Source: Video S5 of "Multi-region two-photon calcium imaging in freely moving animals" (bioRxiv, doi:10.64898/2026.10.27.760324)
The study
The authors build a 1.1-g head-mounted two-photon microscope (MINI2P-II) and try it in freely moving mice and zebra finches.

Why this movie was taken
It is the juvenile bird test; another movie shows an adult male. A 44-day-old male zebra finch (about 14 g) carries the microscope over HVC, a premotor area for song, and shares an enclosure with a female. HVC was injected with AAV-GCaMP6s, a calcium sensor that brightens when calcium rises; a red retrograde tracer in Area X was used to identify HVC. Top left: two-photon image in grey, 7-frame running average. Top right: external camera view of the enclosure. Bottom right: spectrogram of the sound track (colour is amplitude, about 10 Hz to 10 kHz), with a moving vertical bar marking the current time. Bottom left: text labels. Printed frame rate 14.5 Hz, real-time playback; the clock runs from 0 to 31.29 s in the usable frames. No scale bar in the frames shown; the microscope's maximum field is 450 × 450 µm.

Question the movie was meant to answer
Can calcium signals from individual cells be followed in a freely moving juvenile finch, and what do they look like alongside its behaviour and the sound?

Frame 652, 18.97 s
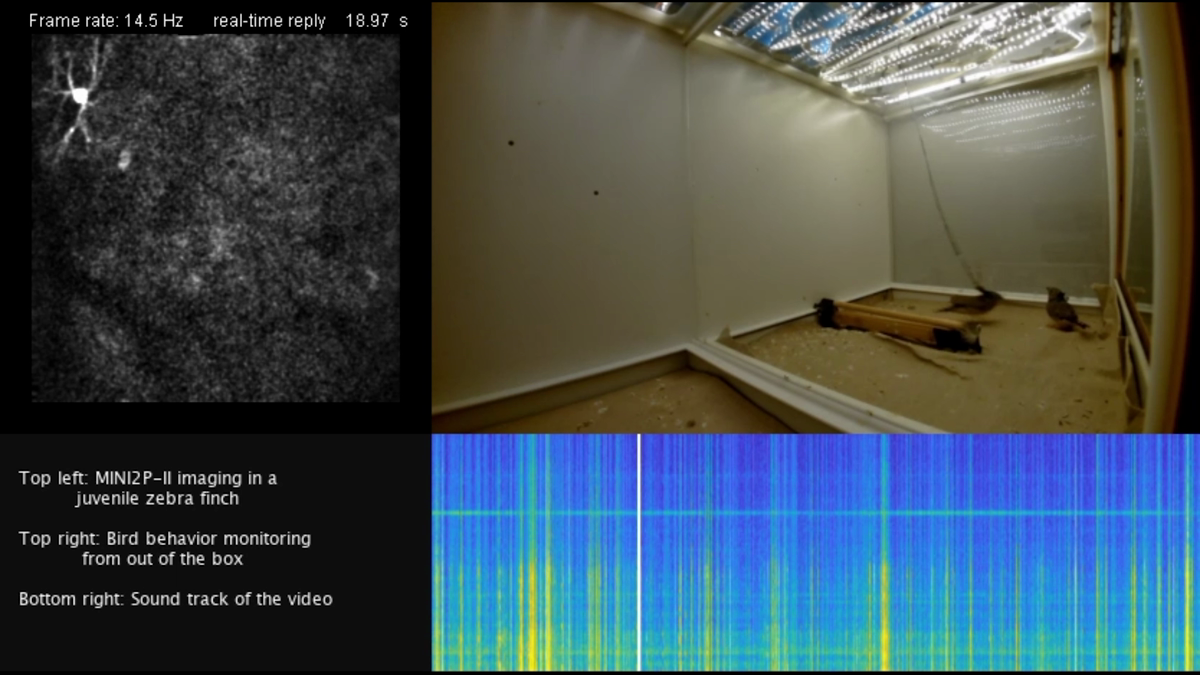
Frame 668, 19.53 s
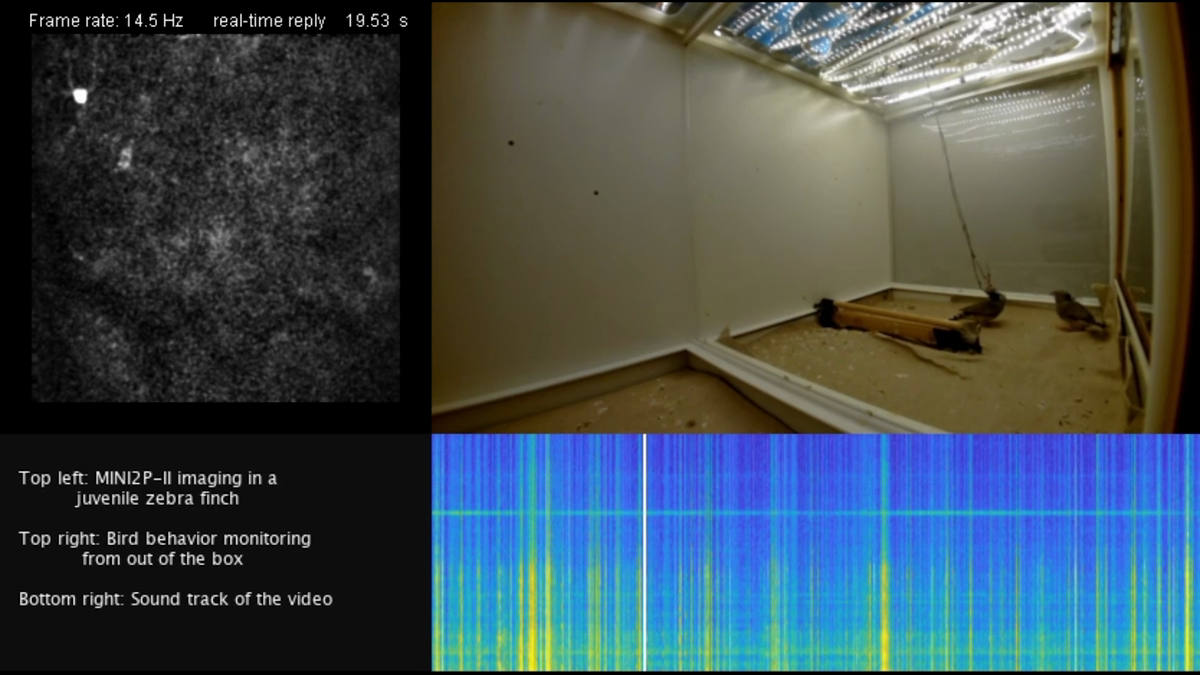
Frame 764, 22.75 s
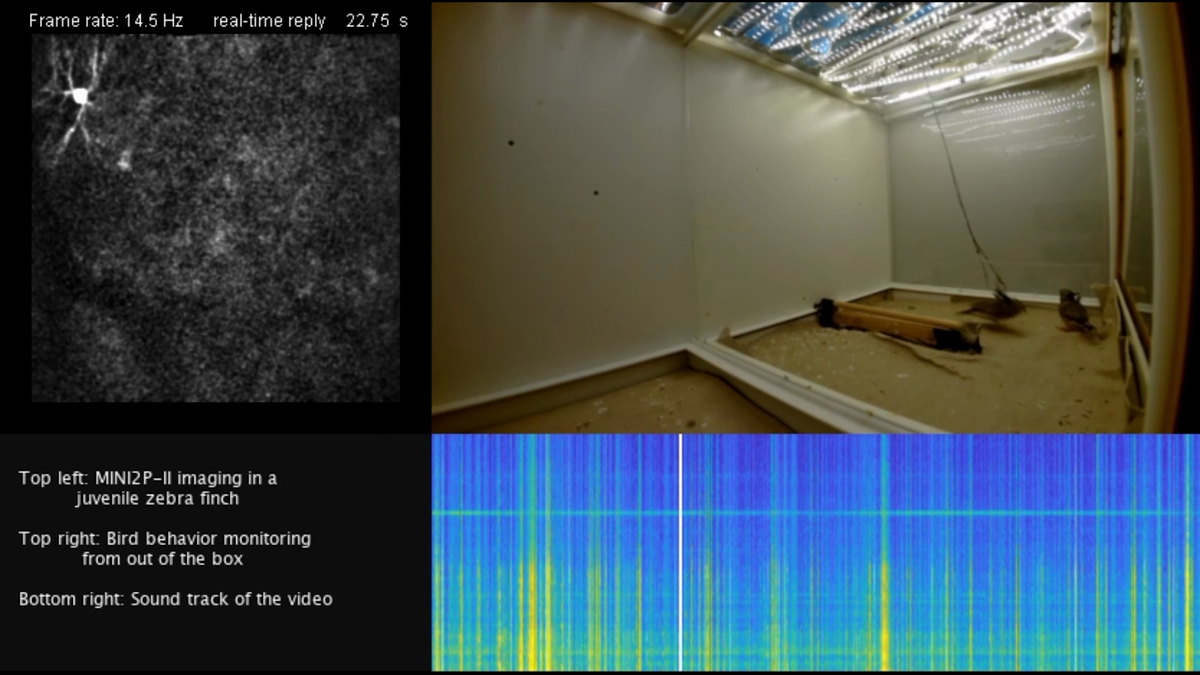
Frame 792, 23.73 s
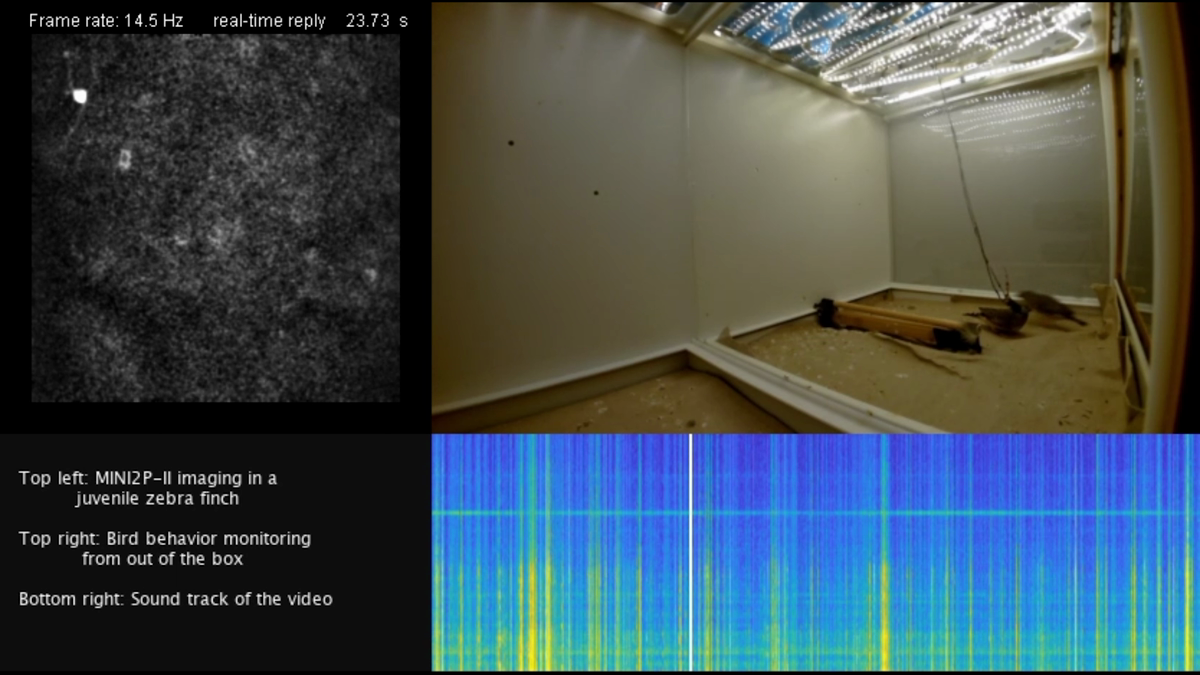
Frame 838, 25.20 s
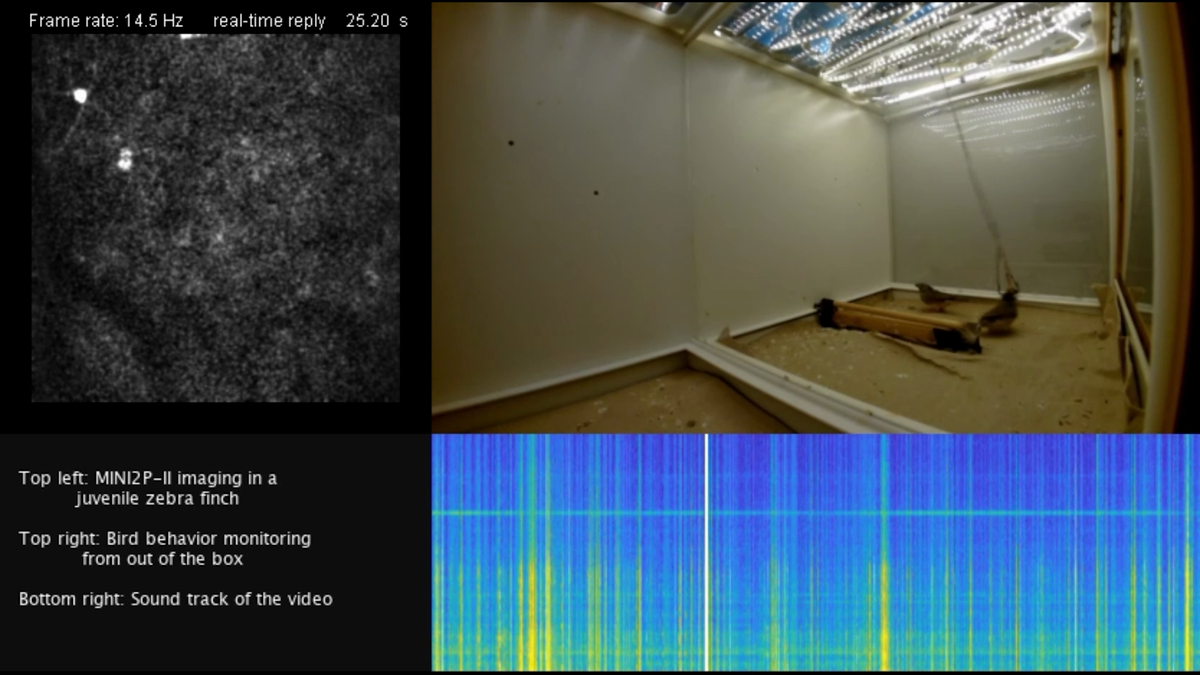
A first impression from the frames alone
Calcium in the movement-linked neuron rises before the male visibly moves. Seen: after about two seconds of near immobility, the soma brightens from about 22.0 s and branches return by about 22.3 s, while the male's clear movement starts only near 22.5 s and blurs at 22.75 s. At 18.55 s branches also return at about the time of a slight shift, before the lunge at 18.9 s. Inference: a true lead favours preparation or arousal over feedback. The seven-frame average can create an apparent lead of about a quarter second, and the camera cannot see small muscle or head movements. The other bird's small posture changes are another possible trigger.

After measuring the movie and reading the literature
Song-area neuron seems to brighten before bird moves
In one of three starts from rest that I checked, a bright neuron in a young finch's song area began to brighten about half a second before the bird visibly moved, but the movie smooths the brain images over seven frames in an unstated direction, which could create most of that head start.

The test that would decide this, onset timing in unaveraged frames against a head sensor or EMG, cannot be run from the movie. What follows concerns one neuron in one bird.

HVC is known for song, so a cell there that becomes active before a young bird merely lunges would be of interest. The display does show this near 22 s. The male is still from 21.65 to 22.43 s. Branches first exceed noise at 21.96 s and soma at 22.03 s; branches climb steeply from 22.3 s. Measurable male motion starts at 22.50-22.57 s, and his microscope tilts at frame 759. The displayed lead is about 0.5 s for the soma and 0.2 s for the main branch rise. Duplicate frames and the compression keyframe do not explain it; a slight image shift could affect only its faintest start.

It is a clear lead in only 1 of 3 starts from rest. Near 18.5 s the head turns first, at 18.36-18.43 s. Near 9.8 s the lead is about 0.1 s, within the smoothing.

Across roughly six bouts, branch rises precede male motion by 0.2 s (r=0.5-0.6). Other measurements weaken the link: tether motion alone is not significantly related, and head moves near 21 s and large turns near 25 s evoke little.

Whether the lead is biological is unresolved. The image is a 7-frame average, confirmed from the noise, of unstated direction. A centred average advances first onset by 0.2 s; a forward one by 0.41 s and the midpoint by 0.2 s, exactly the lag across bouts. The first reader's quarter-second allowance is too small for that case. Displaced frames used as calibration split: 24.94 and 18.36 s favour a trailing average and a real lead; 9.6 and 29.9 s favour a forward one. I found no camera-sync description for the bird session. The female also moves at 21.96 and 22.23-22.36 s.

The paper does not report this. Fig. 6D leaves the cell uncircled and plots no behaviour. The nearest opened paper found activity before song but none solely for other movements in adult HVC-RA cells; HVC units anticipate calls; juvenile AId neurons follow movements. I found no report of HVC leading non-vocal movement.

Verdict: displayed lead at 22 s confirmed; biological lead and its cause unproven.

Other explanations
1. True preparation or arousal, 0.30. For: no visible male motion 21.65-22.43 s; cross-bout midpoint lag 0.2 s, not expected from a centred average; displaced frames at 24.94 and 18.36 s fit a trailing average. Against: unknown average direction and bird-camera sync; only 1 of 3 starts is clean; the 18.5 s start has movement first.
2. Response to the female, 0.18. For: her head moves at 21.96 s, the same frame as the first branch excess, and she turns at 22.23-22.36 and 22.57 s; she also turns at 18.36 s before the 18.5 s rise. Against: her moves at 21.14 and 21.41 s evoke nothing; correlation is weaker (r=0.26, p=0.06). A visual trigger of both movement and cell is not excluded.
3. Hidden small movement, breathing or muscle tone before 22.4 s. For: the bird is small in the frame and compression can suppress small changes. Against: scope outline unchanged. Not excluded.
4. Fixed offset between camera and two-photon streams. Not excluded; the TTL sync in Methods describes mouse tracking.
5. Vocal preparation. Against: no clear call-like sound at 21.3-22.4 s; low-frequency sound rises about 22.5-22.9 s with the lunge. A coarse spectrogram cannot exclude a faint call.
6. Focus change or drift. Against: a branched tree lights and fades while most neighbours do not. The bottom image edge does brighten slightly from about 21.6 to 22.0 s, and the second cell rises from about 47 to 57 at 22.0-22.4 s, so a small shift cannot be fully excluded for the faintest, earliest part of the rise.

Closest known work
Nearest: PMC6592689 (opened by passages), calcium imaging of adult HVC-RA neurons: activity rises seconds before song, and no neurons were found that responded solely to the female or to non-song movements of head, beak or throat. Same: HVC calcium, pre-onset activity. Differs: song, adults, one projection class. What would be new: an HVC cell, in a juvenile, rising before non-vocal movement; here that rests on one neuron and one clean start.
PMC7406282 (opened by passages): male HVC units fire before own calls and before female calls. Same: interacting pair, anticipatory HVC activity. Differs: vocal events, spikes.
PMC7396810 (opened by passages): AId neurons in freely moving juveniles change firing with hops, pecks and preening, some at movement onset. Same: juvenile age, non-vocal movement. Differs: AId, not HVC.
PMC11484889 (abstract only): some HVC projection neurons respond to female calls; auditory.
PMC8599707 (abstract only): juvenile VTA/SNc at vocal initiation; other region.

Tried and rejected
Deconvolution of window plus decay puts a small onset at 21.9-22.0 s and the main burst at 22.3-22.6 s displayed; it depends on the decay constant, so it is used only qualitatively. Brain displacement versus camera motion, to calibrate averaging and sync, gave no clear lag; single displaced frames point both ways. Start-of-movie noise in S5 and both ends of S4 do not reveal the averaging direction. Tether motion alone gave a weak peak (r=0.16, p=0.13), partly because the tether swings; this counts against the link. The halo trace failed (empty mask). The adult 'max rise' in S4 was not used: its 0-2.2 s window may include the white singing box.

